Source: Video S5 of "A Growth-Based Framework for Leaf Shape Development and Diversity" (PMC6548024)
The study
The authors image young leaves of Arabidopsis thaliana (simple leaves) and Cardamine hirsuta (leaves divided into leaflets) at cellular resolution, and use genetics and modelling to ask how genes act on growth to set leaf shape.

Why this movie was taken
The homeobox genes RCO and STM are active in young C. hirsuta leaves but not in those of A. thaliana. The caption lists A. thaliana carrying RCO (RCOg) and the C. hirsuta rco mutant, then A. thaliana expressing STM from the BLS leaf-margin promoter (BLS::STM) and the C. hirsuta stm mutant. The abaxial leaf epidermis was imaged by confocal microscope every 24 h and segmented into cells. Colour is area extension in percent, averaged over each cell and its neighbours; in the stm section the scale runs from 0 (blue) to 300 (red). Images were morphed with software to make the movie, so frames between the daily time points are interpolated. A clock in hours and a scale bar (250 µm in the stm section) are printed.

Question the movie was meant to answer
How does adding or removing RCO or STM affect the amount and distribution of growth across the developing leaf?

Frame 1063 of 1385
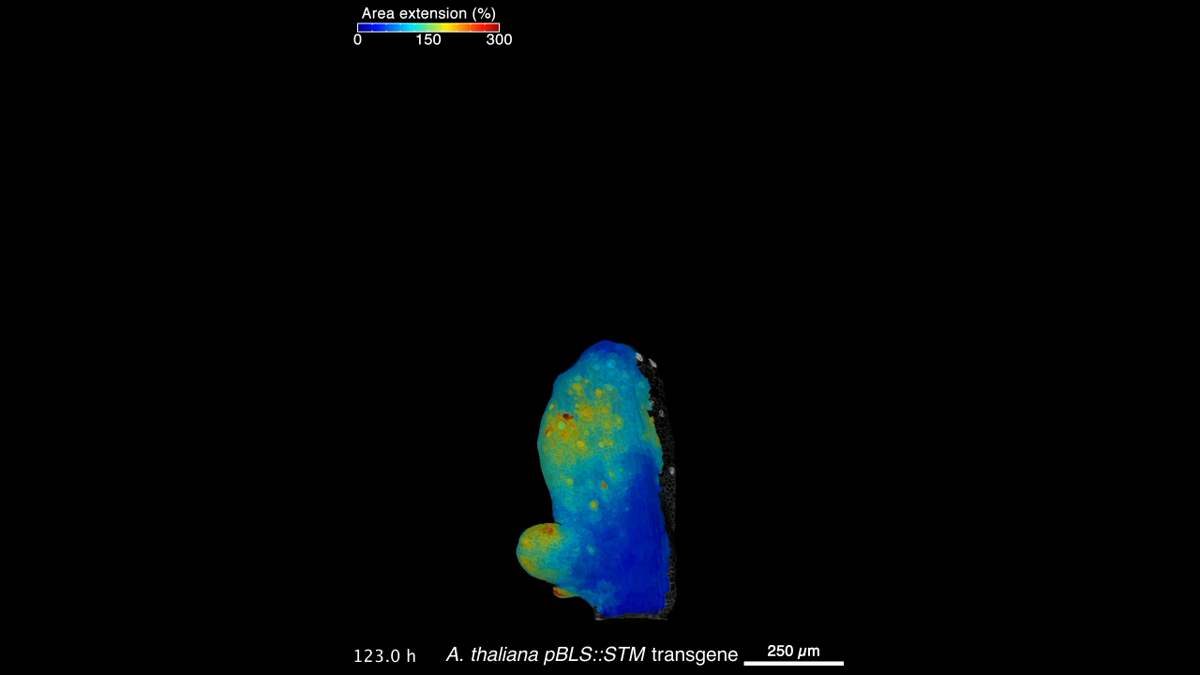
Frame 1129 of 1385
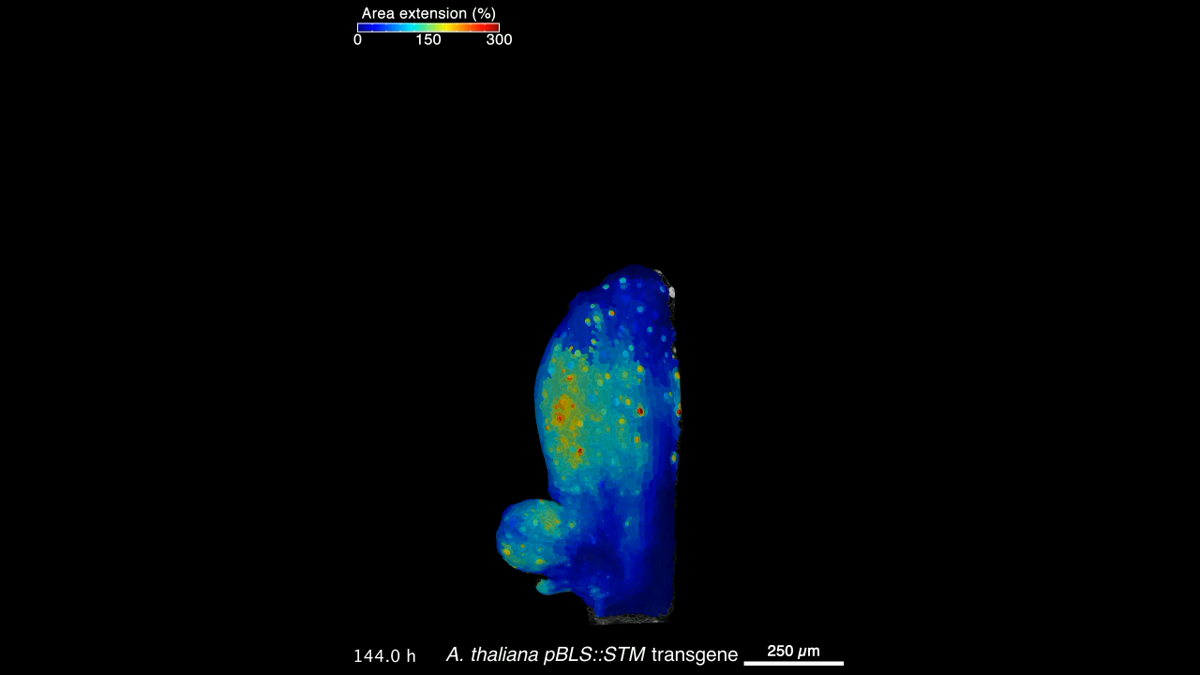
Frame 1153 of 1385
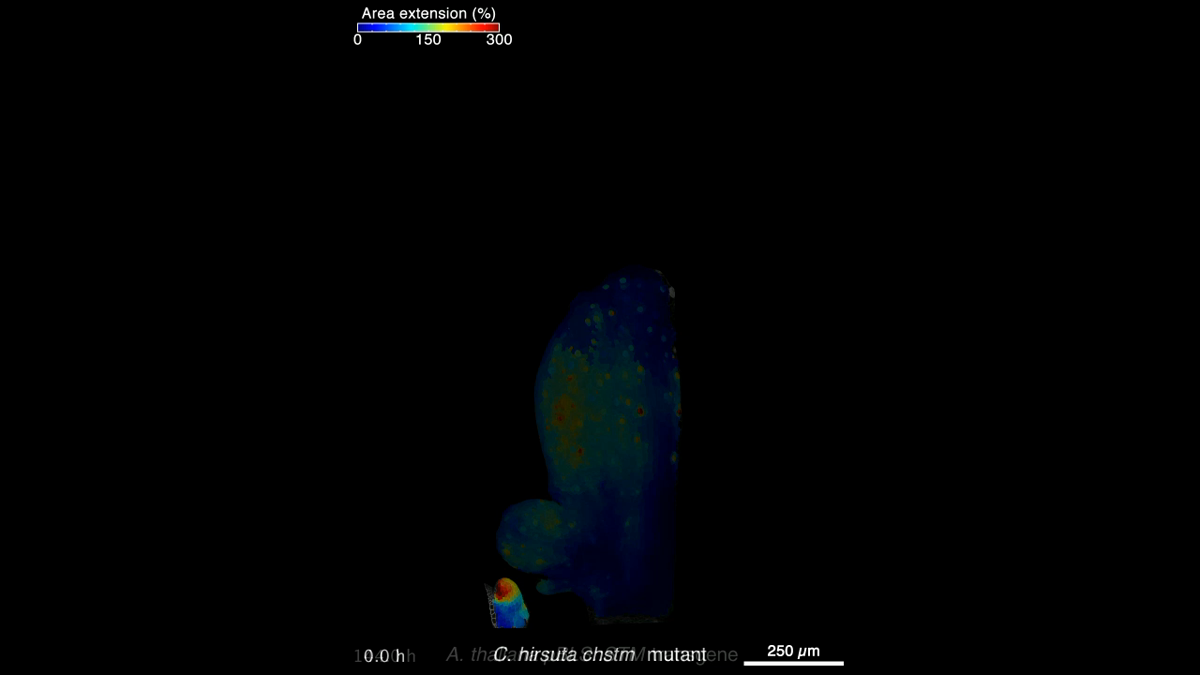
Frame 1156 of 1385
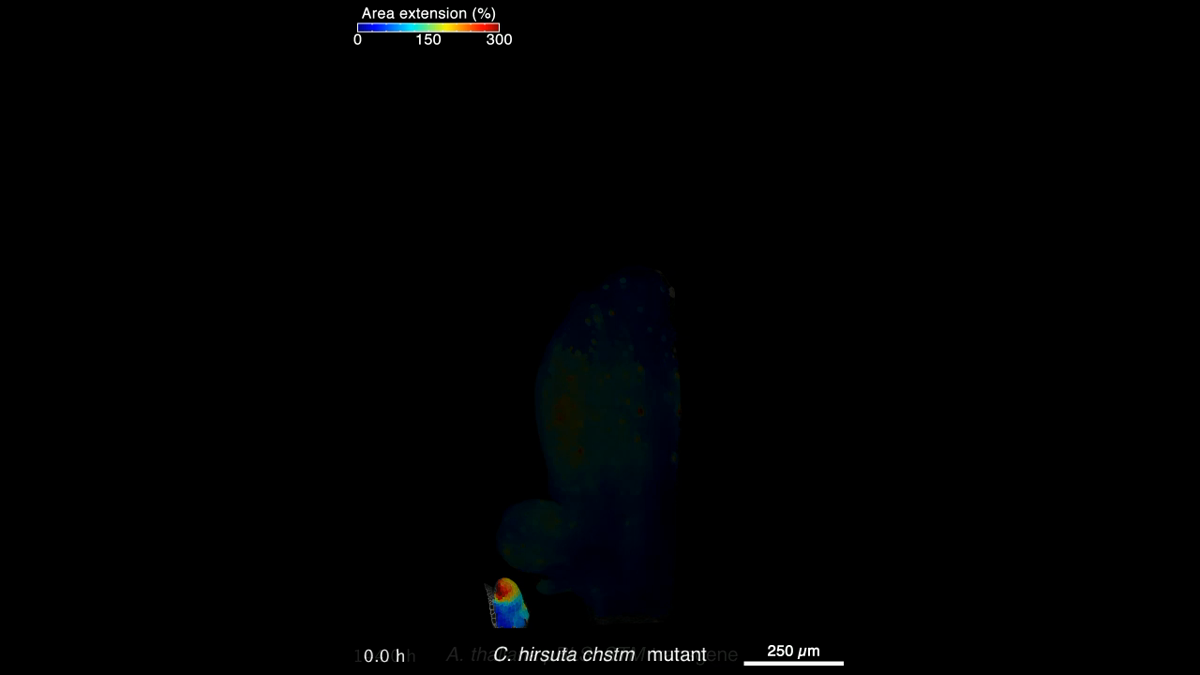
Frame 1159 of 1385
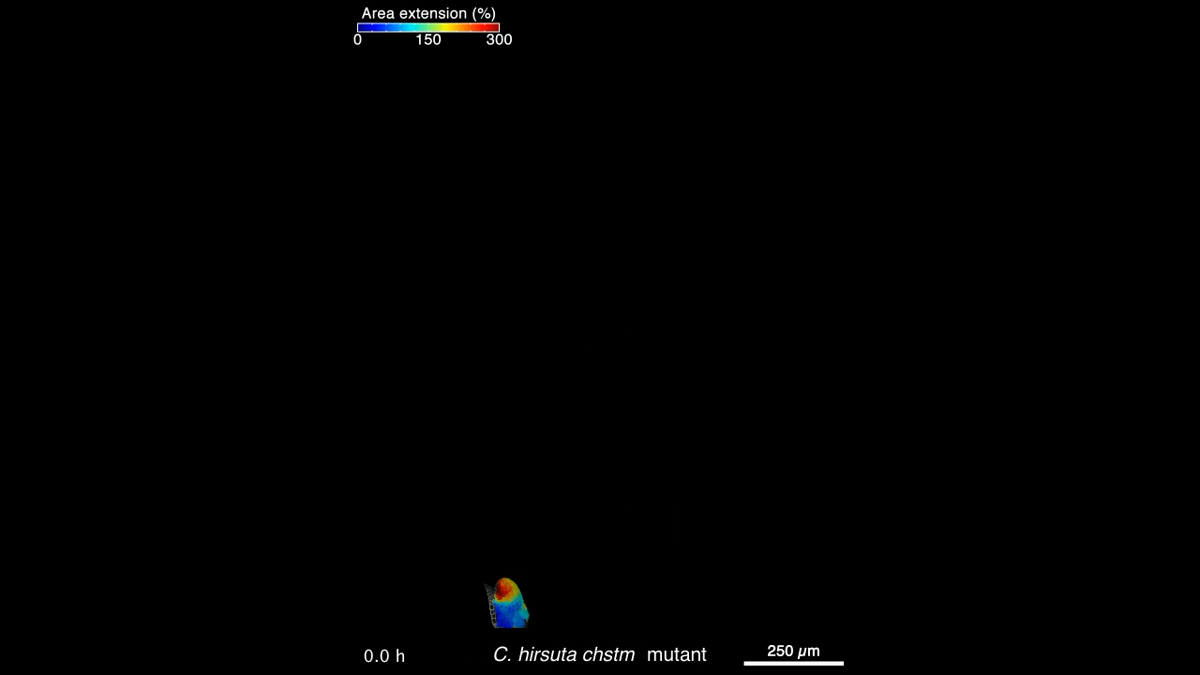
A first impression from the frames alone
Blade growth dips and then recovers away from the margin where STM is driven. Seen: the blade falls to about 80-100% near 94-100 h. Its interior then rises to about 140-180% by 120-123 h and still reaches about 110-185% at 144 h, with the edge slower than the interior. Growth normally declines steadily as leaf tissue matures. Inference: cells may be held in a slow but competent state and then released, or STM at the margin may act at a distance through a mobile signal. A temporary check from handling or imaging could also give a one-day dip.

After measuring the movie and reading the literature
One-day growth dip in an STM-expressing leaf
In one Arabidopsis leaf made to express the gene STM, growth of the upper blade slowed for one day and then partly recovered, but all five comparison leaves, with and without STM, also show a dip and rebound over part of their surface, so the event cannot be credited to STM.

The question is whether the blade of an Arabidopsis leaf expressing STM slows and then speeds up again, and whether this points to STM acting from the margin at a distance. The decisive tests, replicate BLS::STM leaves and co-imaged wild type, cannot be run here, and the specificity test that could be run came out against an STM effect.

The dip itself is real in the pixels of this one leaf. I decoded the heat-map at daily keyframes and followed the same tissue through the morph. Distal interior tissue grew 143% in the day ending at 72 h, 104% at 96 h, 165% at 120 h and 125% at 144 h. Outline area, which does not use colour, rose 57%, 108% and 62% over the last three days, though it is a projection. Base and protrusion kept declining. By colour the edge rebounded too, 83 to 133%, so the recovery is not confined to the interior; edge expansion measured from the morph did not rebound, which is a conflict I could not resolve.

Growth does not decline steadily elsewhere either. The fraction of tracked tissue that falls and then rises by more than 20 points is 41% here and 38% in wild-type C. hirsuta, but also 25% in wild-type A. thaliana, 14% in RCOg, 25% in rco and 22% in stm. All six leaves show it. The excess in two leaves is suggestive only, with one leaf per genotype and the interval chosen afterwards. The C. hirsuta leaf dips about a day later than the paper's pooled means, and the pooled BLS::STM mean barely recovers.

The distance argument also fails at its premise. A nuclear BLS reporter labels a broad band of blade with the outermost cells dim, and BLS-driven STM-VENUS lies inside the blade. That band overlaps the rebound zone, with stage matching unproven.

Two explanations stay open. Single cultured leaves may simply vary from day to day, perhaps through handling. Or STM, which the authors show slows early growth and delays maturation, may leave immature blade to grow in a later basipetal wave; late lobing in Fig. 4T fits this. Neither cause was tested.

Fig. 4S already maps this leaf with a shallower dip, uncommented in the text I read, and two growth waves with delayed differentiation are described for cauline leaves (PMC11444300). What remains is the tracked size of one unreplicated dip, of low interest.

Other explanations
1. Real developmental course under delayed maturation: slow phase, then a basipetal growth wave in immature tissue, about 40%. FOR: fast zone moves basally; lobing appears late in Fig. 4T; authors report slowed early growth, delayed differentiation and prolonged growth; broad PIN1 in Fig. S5I; the two largest fractions are the two leaves expressing STM together with normal RCO status for their species, BLS::STM and C. hirsuta wild type. AGAINST: dips also occur without leaf STM; rco, which keeps STM, has only 25%; the C. hirsuta leaf dips in the map at 120 h, about 6 DAI, whereas the paper's pooled C. hirsuta low is at 4-5 DAI, so they do not match in time. 
2. STM acting at a distance, about 4%. FOR: KN1 protein and mRNA traffic between cells (PMC9272838 abstract). AGAINST: nuclear pBLS::3xGFP marks a broad lateral blade band with the outermost cells dim, and BLS>>STM-VENUS lies inside the blade, overlapping the rebound zone left of the midrib. Reporter stage may not equal 96-144 h, and non-mobile STM was not tested. 
3. Display, morph or projection artefact, about 6%. FOR: smoothing; Fig. 4S at 6 DAI is less blue than the movie at 96 h; edge flow expansion shows no rebound. AGAINST: outline growth shows low-high-low. 
4. Splicing: Methods say only the first 1-2 or 1-3 DAI come from other series, before the dip.

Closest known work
Nearest: PMC6548024 (source, opened), which maps this leaf in Fig. 4S and plots a dip then rise for C. hirsuta means in Fig. S1H. Left as new: only the tracked size of the one-day dip in this leaf and the count of similar events in six leaves. 
PMC11444300 (passages opened): cauline leaves 'display two successive waves of growth at the cellular scale', with transient suppression and delayed differentiation. Same: slow phase then regrowth in a late-maturing Arabidopsis leaf. Differs: lasts many days, no STM transgene. 
PMC9272838 (abstract only): KN1 mobility; bears on rival 2. 
PMC8358407 (opened, search words not found): nothing used.

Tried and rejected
Needed and cannot be run: a BLS::STM replicate through 7-8 DAI, co-mounted wild type on the same day, non-mobile STM, stage-matched BLS reporter. Run and against STM specificity: tracked dips in wild type A. thaliana, RCOg, rco and stm. Colour timing by correlation with warp growth was not decisive (0.53 end against 0.61 start at 96 h); I rely on the Methods. Flow expansion before 72 h was unreliable and not used. A check gave no output and was rerun in parts; the flow settings differ slightly between those runs. Untracked whole-map values were given little weight. rco tracking lost 13% of pixels at 129 h-stage key 697.

